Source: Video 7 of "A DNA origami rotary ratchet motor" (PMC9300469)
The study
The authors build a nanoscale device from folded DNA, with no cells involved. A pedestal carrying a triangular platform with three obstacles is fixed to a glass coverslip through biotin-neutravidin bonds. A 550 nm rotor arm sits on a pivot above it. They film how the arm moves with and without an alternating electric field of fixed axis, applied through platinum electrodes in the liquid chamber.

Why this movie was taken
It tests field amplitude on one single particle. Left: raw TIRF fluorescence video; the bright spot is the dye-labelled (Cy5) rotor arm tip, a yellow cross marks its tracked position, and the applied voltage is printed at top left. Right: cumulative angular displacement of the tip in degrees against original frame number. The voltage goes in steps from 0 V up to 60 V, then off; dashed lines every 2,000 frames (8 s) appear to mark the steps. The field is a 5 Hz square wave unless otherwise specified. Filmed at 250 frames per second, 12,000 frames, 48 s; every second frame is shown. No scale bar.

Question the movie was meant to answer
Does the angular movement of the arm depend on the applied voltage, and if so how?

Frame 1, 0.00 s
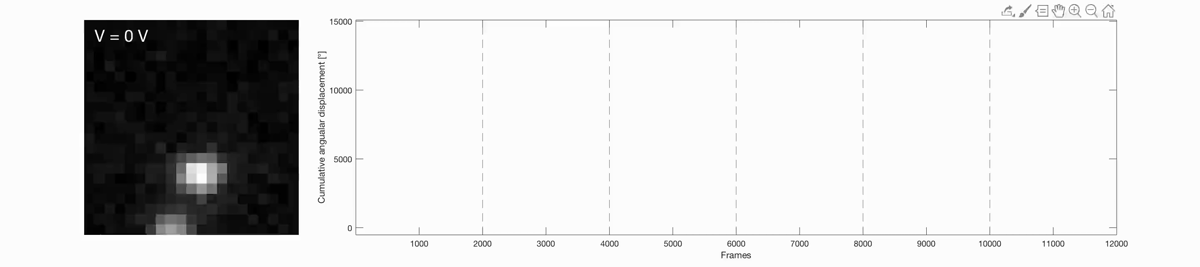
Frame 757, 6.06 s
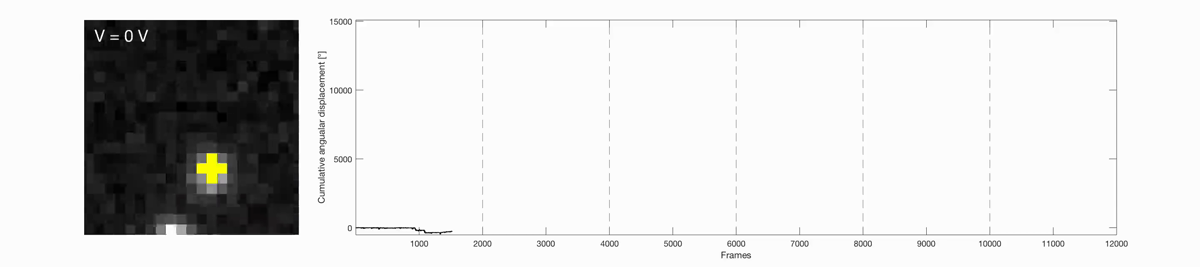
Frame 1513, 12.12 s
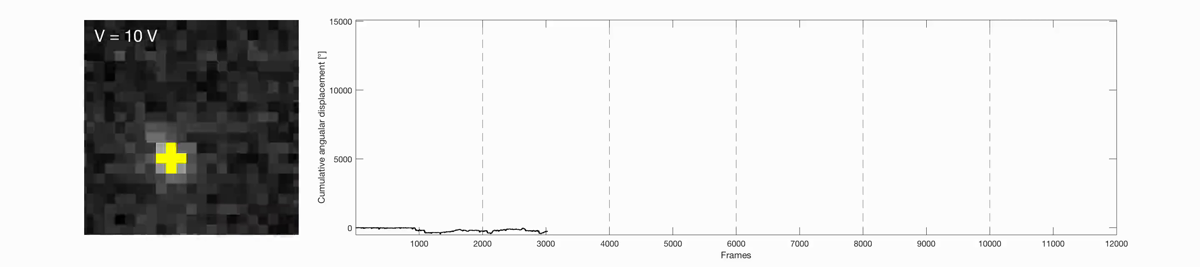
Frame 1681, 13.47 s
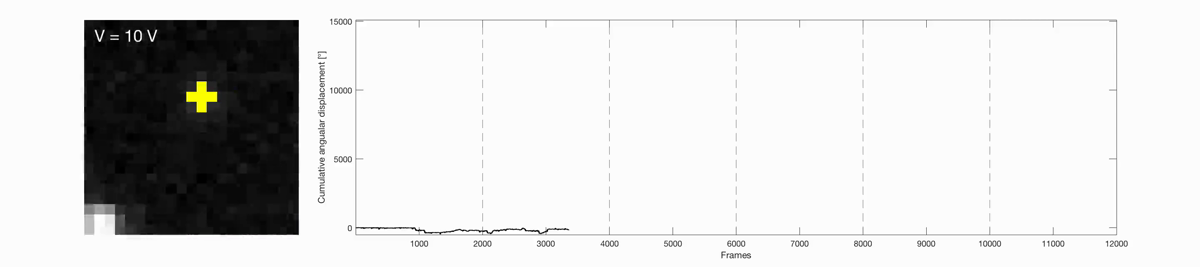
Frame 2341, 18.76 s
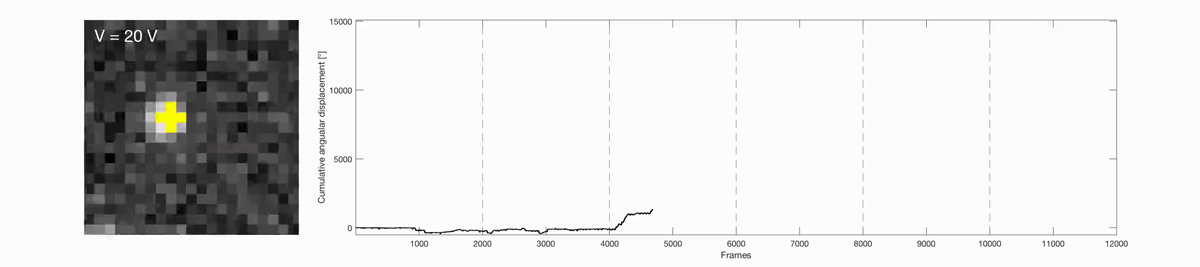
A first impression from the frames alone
The driven swing axis lies well away from the axis joining the two undriven wells. Seen: without field the tip rests mainly at two opposite sites. At 40 and 60 V the sampled tip positions instead gather at two other, nearly opposite sites, on an axis rotated roughly 60 to 70° from the first. Inference: the field axis, as the arm feels it, crosses the wells obliquely. In a driven rotor of this type that relative angle should decide the direction and efficiency of rectification, so it could explain this particle's positive sense and its tolerance of 20 V. The notes invoke an unspecified asymmetry, and this may be a measurable candidate. With a path radius of only about four camera pixels the angle is uncertain by perhaps 15°.

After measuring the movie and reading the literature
Driven DNA arm stops away from resting spots
When a strong back-and-forth electric field drives this one DNA arm, it stops at two spots about 60 degrees away from the two places where it rests without the field, and in five of the six movies examined the offset has the sign that published models predict for the turning direction, the sixth being undecided.

The device is a DNA arm on a pivot. Its platform makes energy wells where the arm rests, and a field that flips along one axis drives it. The first reader thought the driven arm stops well away from its resting places. In this particle that is right.

I rebuilt the camera pixels and fitted the spot and its circular path (residual about 0.1 px). Without field the tip sits near -82 and +96 degrees, with the same axis at the start and end of the film. Sorting frames by drive phase gives driven ends near -20 and +165 degrees at both 40 and 60 V. The axes differ by 61 (55-68) and 65 (59-69) degrees; 5-11% of settled driven frames lie near a well, against 93% undriven. At 10 V the arm keeps its resting axis.

Does this angle decide direction? One movie does not say so. In Video 8, the matched voltage sweep, the angle is close to 90 degrees and its sign changes with how the half-cycles are weighted, yet the motor turns steadily counter-clockwise. Some other asymmetry may help there.

Four of the five other movies agree. Videos 1 and 2 turn in opposite senses and have angles of +21 and -44 degrees, with intervals that exclude zero. In Videos 3 and 4 the field axis was rotated. The arm's response shows that the label runs counter-clockwise from vertical; the two motors' wells then differ by 103 degrees (about 13 either way) and their speed curves by 104. Counting this movie, five of six particles fit and one is undecided. These are the authors' chosen examples, so the count says nothing about motors in general.

What remains untested: the true field axis here, which a neighbouring motor suggests is nearer horizontal, making the angle up to about 80 degrees; whether lesser obstacle wells set the exact stopping points, although the arm almost never rests there at low or no field (11 of 270 frames); and any link to efficiency or to 20 V. Cause is inferred, since the field was not rotated on this particle.

The idea is already in print. The source says direction depends on where the minima lie relative to the field axis, draws it in Fig. 4 and Extended Data Fig. 2, and shows sinusoidal speed against field angle in Fig. 3c,d. I did not see driven ends plotted against wells for single particles. PMC11066961 performs the proposed test on hundreds of simpler rotors and finds speed proportional to sin 2alpha.

Verdict: a real observation with a sound, already published explanation; what is left is a small per-particle check.

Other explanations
1. The driven ends are lesser obstacle minima (six minima); 60-deg spacing would put them near 158 and -22 deg. For: measured ends are 163-166 and -19 to -23. Against: with low or no field the arm was within 15 deg of those two sites in only 8 and 3 of 270 frames, and Video 8 ends (-167, about -50) do not fit such a grid. Not excluded; about 20% that a minor minimum sets the exact end angle. It would add to the field account, not replace it.
2. Sampling or tracking artefact, under 2%: spot fits and raw phase averages agree, the wells match before and after, and the neighbour gives the same drive phase.
3. The angle does not determine direction, about 8%. For: Video 8 (undecided or wrong under two of three weightings). Against: Videos 1-4.
4. Unequal wells or another asymmetry also contributes, about 45% as a secondary factor. For: Video 8 turns steadily although its angle is near 90 deg, where the two-fold toy model gives almost no net turning, and its ends are not opposite.

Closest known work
PMC11066961 (Rothfischer et al., Nano Lett 2024; opened at passages): a simpler DNA origami rotor with two intrinsic minima about 180 deg apart. The mismatch alpha between nearest minimum and field was measured in runs of 170-400 structures; speed follows sin 2alpha and the sign of alpha sets CW or CCW, in Brownian and deterministic regimes. Same: the proposed explanation and the proposed test. Different: another device, without the triangle's obstacles.
PMC9300469 (source; opened): states, models and controls the effect by rotating the field, without plotting well axis against driven ends.
PMC4788491, PMC10950783, PMC13579214 (search entries only, not opened): an unpowered DNA rotor, a turbine whose chirality sets direction, magnetic rotors.
Left as new: only a small per-particle check of the published model on this six-minimum device.

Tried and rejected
- My earlier count of 5 of 5 movies is withdrawn: equal weighting reverses the sign for Video 8, so it is 4 of 5 with one undecided.
- Well-to-end angles quoted earlier for Videos 1 and 2 from phase bins (about +30, -69) are replaced by settled-half estimates with intervals (+21, -44); signs unchanged.
- Pooled, unphased driven histograms mislead for Video 8.
- A check assumed two camera frames per movie frame for Videos 3 and 4; the frame counts need three. It and the Video 2 off/on split in a check were redone in a check.
- The first cross detector found nothing usable; fixed in a check.
- The two-fold Langevin toy model has arbitrary parameters; used only for sign and for near-zero turning at 89-91 deg.
- Fine stroke trajectories cannot be recovered at 80 ms sampling.

